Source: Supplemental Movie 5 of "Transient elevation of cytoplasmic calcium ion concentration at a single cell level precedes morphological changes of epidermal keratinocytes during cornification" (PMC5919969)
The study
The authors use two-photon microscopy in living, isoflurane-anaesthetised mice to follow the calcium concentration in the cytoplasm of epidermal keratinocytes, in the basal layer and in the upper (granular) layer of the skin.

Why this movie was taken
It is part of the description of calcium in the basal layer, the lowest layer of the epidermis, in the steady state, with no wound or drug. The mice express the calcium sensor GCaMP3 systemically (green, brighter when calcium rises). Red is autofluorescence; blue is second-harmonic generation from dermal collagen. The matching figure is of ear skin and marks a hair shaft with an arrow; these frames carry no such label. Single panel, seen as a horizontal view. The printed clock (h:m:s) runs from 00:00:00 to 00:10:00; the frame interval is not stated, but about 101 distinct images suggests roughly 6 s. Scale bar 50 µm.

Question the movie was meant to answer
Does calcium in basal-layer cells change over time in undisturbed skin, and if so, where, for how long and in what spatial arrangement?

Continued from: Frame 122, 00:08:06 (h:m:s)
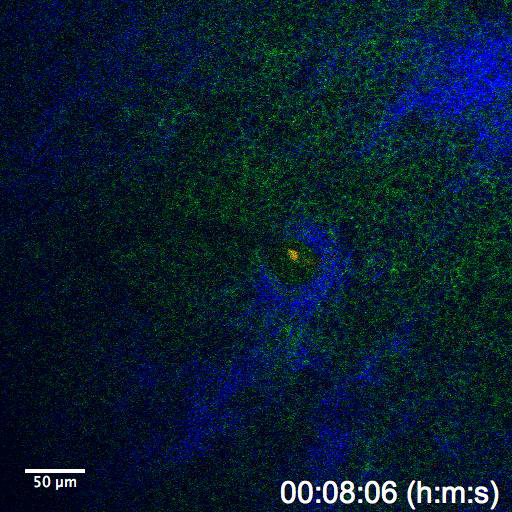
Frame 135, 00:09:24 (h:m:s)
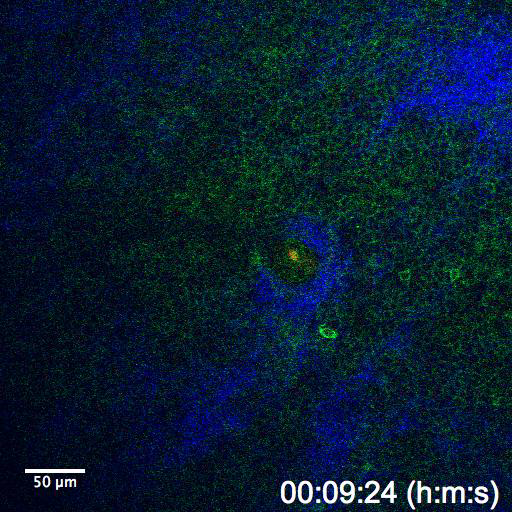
The basal sheet stays almost silent for about 24 s, then by about 8:36 resumes scattered single-cell firing, so the quiet after the second wave was a lull rather than exhaustion. At 8:48 three widely separated keratinocytes have high calcium, the strongest about 65 µm from the hair shaft. By 9:00 that cell is fading and one distant cell has recovered, while the other stays high, so release or clearance again differs between cells. A different cell near dermal collagen is high only at 9:12.

By 9:24 a single keratinocyte beyond the follicle's collagen border has been strongly active for at least 6 s, its GCaMP3 signal ringing a dark nucleus, and two weaker cells about 40 µm apart fire elsewhere. No active cells bridge these sites and no front forms, which favours independent triggers. The weak signal at the follicle wall where the second wave began is still there and somewhat stronger from 9:00 to 9:24. It is a lasting feature of this spot, and by itself does not launch a wave. Neighbours probably receive too little IP3, calcium or ATP to fire, so strong calcium in one cell still does not ensure a wave.

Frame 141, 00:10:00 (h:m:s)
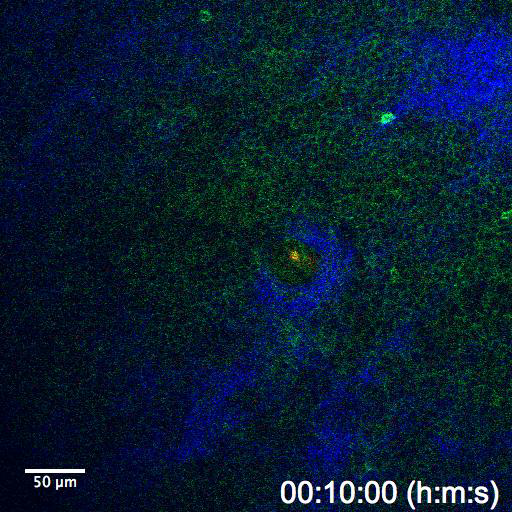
The basal sheet ends the movie in its resting mode: brief calcium rises in single cells or tiny groups, without a third wave. The strongly active keratinocyte beyond the follicle's collagen border peaks at 9:30 and hands its rise to a touching neighbour, which lights by 9:36, peaks at 9:42 as the first recovers, and is near background by 9:54. A delay of about 12 s between touching cells fits a short relay through gap junctions or local ATP, which ends after one step. Of the two weaker cells, one recovers by 9:30 while the other is joined by touching cells; this group has recovered by 9:42. I favoured independent triggers there, but those cells probably also passed weak signals to neighbours.

By 9:48 a cell beside dermal collagen, about 140 µm from the hair shaft, switches on within 6 s and stays high to 10:00 without recruiting neighbours. Two others fire over 100 µm away, at 9:54 and 10:00, probably independently. The follicle-wall signal weakens but remains.

Undisturbed basal cells therefore signal in two modes here: frequent local rises and rare waves, perhaps needing a stronger shared trigger. Two waves are too few to establish a rhythm.

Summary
Basal keratinocytes keep cytosolic calcium low, but in this undisturbed skin they raise it briefly in two ways. Single cells or groups of two to three touching cells fire at scattered, changing sites, mostly for about 6–30 s (typically 12 s). Much larger groups occasionally take part in a wave. One wave was under way at 0:00 beside a hair follicle. It expanded at about 1 µm/s into a broken ring by 0:36 and had nearly ended by 1:30, leaving sparse firing. A second wave began at 5:24 in a packed group at the follicle's rim, about 40 µm from the hair shaft, hollowed out by 5:54, formed a ring by 6:18 and was largely cleared by 6:48. A lull around 8:06–8:36 and renewed scattered firing followed. The dim gap across both waves follows the hair shaft, so it is probably shade rather than a barrier. Moving edges and recovering centres fit calcium release, relay and clearance. In cultured keratinocytes, models and blockers point to ATP and gap junctions (PMC3963930); this movie cannot tell them apart, nor release from entry.

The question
This movie answers clearly for this field: basal calcium changes over time. Local rises occur across the sheet, as in the touching cells at 3:54 and single cells at 10:00. Some pass between neighbours, as at 2:48 and 9:36, but most do not spread visibly. Waves arise beside the follicle, with rings at 0:36 and 6:18. Core cells of the second wave stayed high for about 20–30 s, and that wave lasted about 85 s overall. The answer is only partial for skin generally: this is one field, the first wave's onset is missing, and two waves cannot establish a rhythm. Later work with a keratinocyte-restricted sensor found the same mix in mouse ear: about two-thirds single cells, a third small neighbourhoods and about 3% waves (PMC10140546). Sampling at 6 s in one plane misses faster or out-of-plane spread, and isoflurane may alter signalling.

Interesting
1. The second wave repeats the first almost cell for cell: 6:06 matches 0:00, and 6:18 matches 0:12. The first wave probably began about 40 s before the recording. A fixed starting point plus stable coupling could produce this. I am confident of the repeat, not the cause. Hour-long volumetric imaging around many follicles, with nerve labelling, would test it.

2. A weak signal at the follicle wall persists throughout, about 15 µm from the burst's centre. A companion movie from this study is described as showing clusters around a continuously fluorescent cell, so such a cell could be the source. Here it rose sharply only after its neighbours, which argues against a simple calcium pacemaker. Confidence in the link is low. Identifying the cell with lineage markers, then ablating it, would test this.

3. The second wave spread less far, about 80 µm from its centre, while the first exceeded 100 µm. Incomplete recovery of stores or receptors, or a weaker trigger, could explain this. Confidence is moderate for the difference and low for the cause. Repeated local ATP uncaging at varied intervals would measure refractoriness.

4. Strongly active single cells rarely recruit neighbours, so waves may require several cells to fire together. Systemic GCaMP3 also means some isolated cells might not be keratinocytes. Losing connexin43 left event number and neighbourhood size unchanged in later work (PMC10140546), so other connexins or ATP may carry local spread. Confidence is moderate. Graded stimulation of one versus several cells, with purinergic and broader connexin blockade, would test this.

